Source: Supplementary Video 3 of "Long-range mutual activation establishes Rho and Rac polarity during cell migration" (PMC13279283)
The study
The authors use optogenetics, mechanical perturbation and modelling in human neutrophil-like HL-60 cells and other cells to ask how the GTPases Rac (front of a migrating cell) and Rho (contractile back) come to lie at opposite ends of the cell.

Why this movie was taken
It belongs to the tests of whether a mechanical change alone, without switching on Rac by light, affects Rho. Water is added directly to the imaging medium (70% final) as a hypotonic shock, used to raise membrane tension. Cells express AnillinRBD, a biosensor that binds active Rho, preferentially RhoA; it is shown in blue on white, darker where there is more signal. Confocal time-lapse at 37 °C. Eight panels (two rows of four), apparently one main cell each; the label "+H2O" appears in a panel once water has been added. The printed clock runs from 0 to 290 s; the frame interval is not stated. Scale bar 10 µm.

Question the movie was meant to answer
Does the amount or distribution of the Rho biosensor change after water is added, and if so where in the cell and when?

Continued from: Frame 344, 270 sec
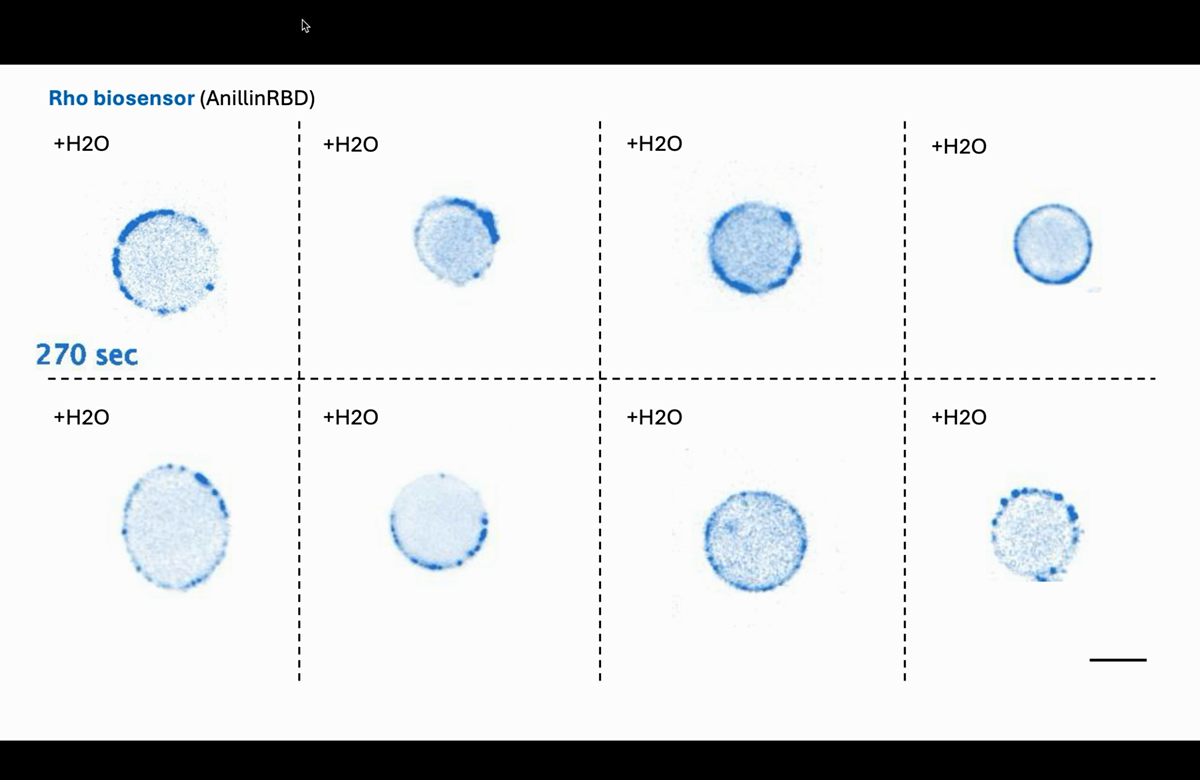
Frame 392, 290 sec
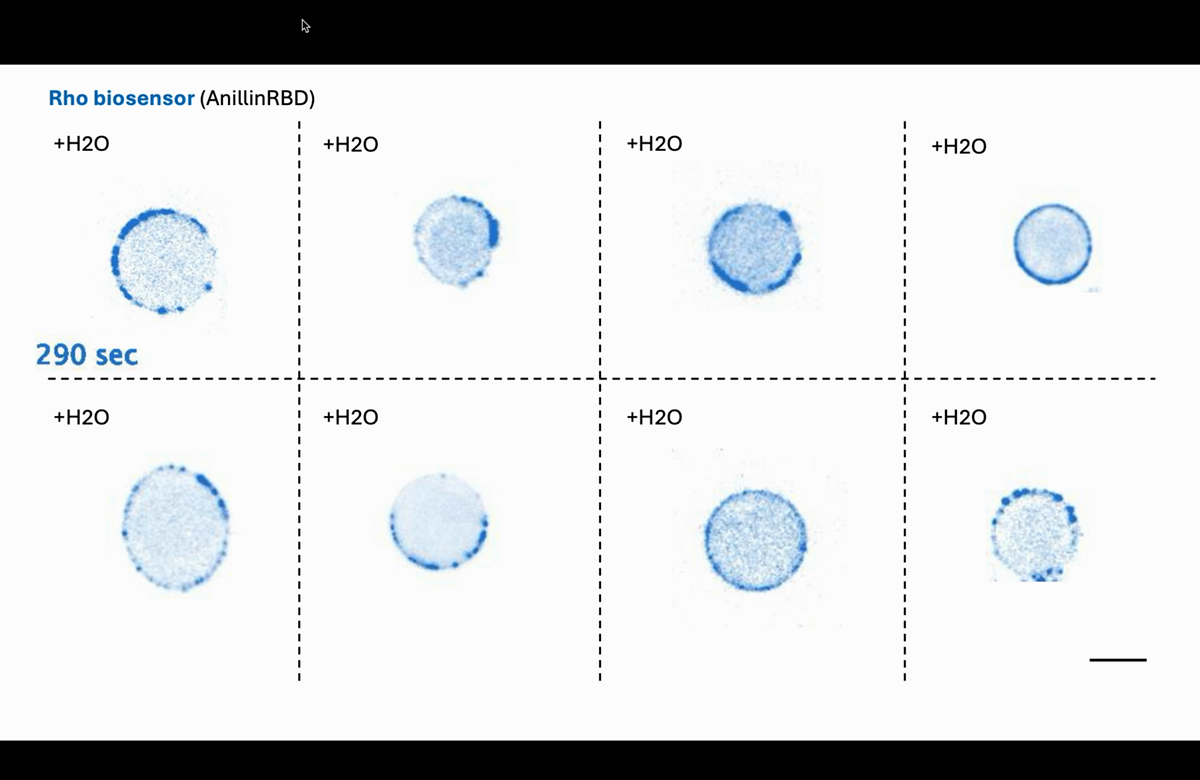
Four minutes after dilution, the cells stay swollen and active Rho remains on the cortex, still condensing within its domains. The second upper cell stops extending its flank arc: by 290 s AnillinRBD has gathered into one thick plaque, while the adjoining part of the arc thins into beads. Its opposite margin stays sensor-poor and slightly ragged. Rho is probably clustering through local feedback or being swept together by cortical flow, though membrane folding at a contracting site could also thicken the signal. In the third upper cell, the lower crescent similarly strengthens at one end and breaks up along the rest.

The other cells largely keep their rims, arcs or foci. The movie therefore shows a sustained but uneven enrichment of cortical Rho after water, starting within about 10–30 s in some cells and 60–100 s in others. It is an outright gain where new foci and arcs form, but in the first and third lower cells mostly an edge that holds its signal better than the fading interior. This supports mechanical activation of Rho, but tension is not measured, and osmotic or ionic effects of dilution remain possible.

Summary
RhoA-GTP acts at the plasma membrane, driving myosin contraction at the cell rear, and AnillinRBD gathers where Rho is active. In undiluted medium (0–50 s) Rho already occupied local domains in several cells. Foci turned over within 10–20 s while the enriched side held its place, and the second upper cell paired a sensor-poor ragged front with a Rho-rich rear. After water (labelled at 50 s) all cells rounded and swelled, but not together: the third upper and last lower cells mostly by 80 s, the first three lower cells by about 140 s (roughly 20% wider), the first upper cell until 180 s, and the second upper cell only from 110 to 210 s. Its ragged front was gone by 80 s, before it swelled. Edge sensor rose from 60–80 s in the first and third upper and second and last lower cells, from 120 s as a near-complete rim in the fourth upper, and from 150 s as a flank arc in the second upper. To 290 s Rho stayed cortical, rearranging into arcs, crescents and plaques. Stretch probably promotes Rho activation broadly, with local feedback shaping where it accumulates.

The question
Yes: the biosensor redistributes to the cell edge after water, starting 10–30 s later in some cells and 60–100 s later in others, and stays there to 290 s. Comparing 50 s with 140 and 230 s shows it best: the fourth upper cell goes from diffuse sensor to a rim, and the first and third upper cells enlarge existing domains. In the first and third lower cells the edge gains only relative to a fading interior, and the lower second cell trades large patches for smaller foci and an adjoining rim, leaving its far margin bare. The movie answers where and when clearly, but a mechanical cause only partly: tension and Rac are not measured, there is no isotonic-addition control, and total Rho activity is not quantified. Other evidence helps. In HL-60 cells a shock to 70 mOsm raised membrane tension, whereas one to 140 mOsm did not (PMC4900667). In this paper's Video 5, one Rictor-knockout cell given water swells by about 15% but loses its focus and builds no strong rim, so swelling and dilution alone do not produce the pattern. In Video 4, pipette aspiration without dilution also gathers the sensor at the edge.

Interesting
First, the second upper cell loses its rear cap and builds a new plaque on the flank, roughly a quarter-turn away. The old tip stays in place while the new arc appears, so rotation is unlikely. Swelling may erase polarity and let Rho choose a new site. I am fairly sure of the shift, but it is one cell. A Rac sensor would show whether the front moves too.

Second, cortical Rho is often beaded, and beads merge into arcs in the first upper cell. They could be feedback-driven clusters, actomyosin-swept patches or membrane folds. The pattern is clear, its cause uncertain. A membrane marker, with ROCK or myosin inhibition, would separate these.

Third, swelling and Rho are only loosely matched. The second upper cell swells late and responds late, as stretch would predict, but the fourth forms the clearest rim with only about 6–11% widening, and the third slims by about 4% after 120 s while its edge signal grows. Membrane reserve, rather than volume, may decide when tension rises. Confidence is low from one plane; 3D volume, tension measurements and isotonic low-salt medium would help.

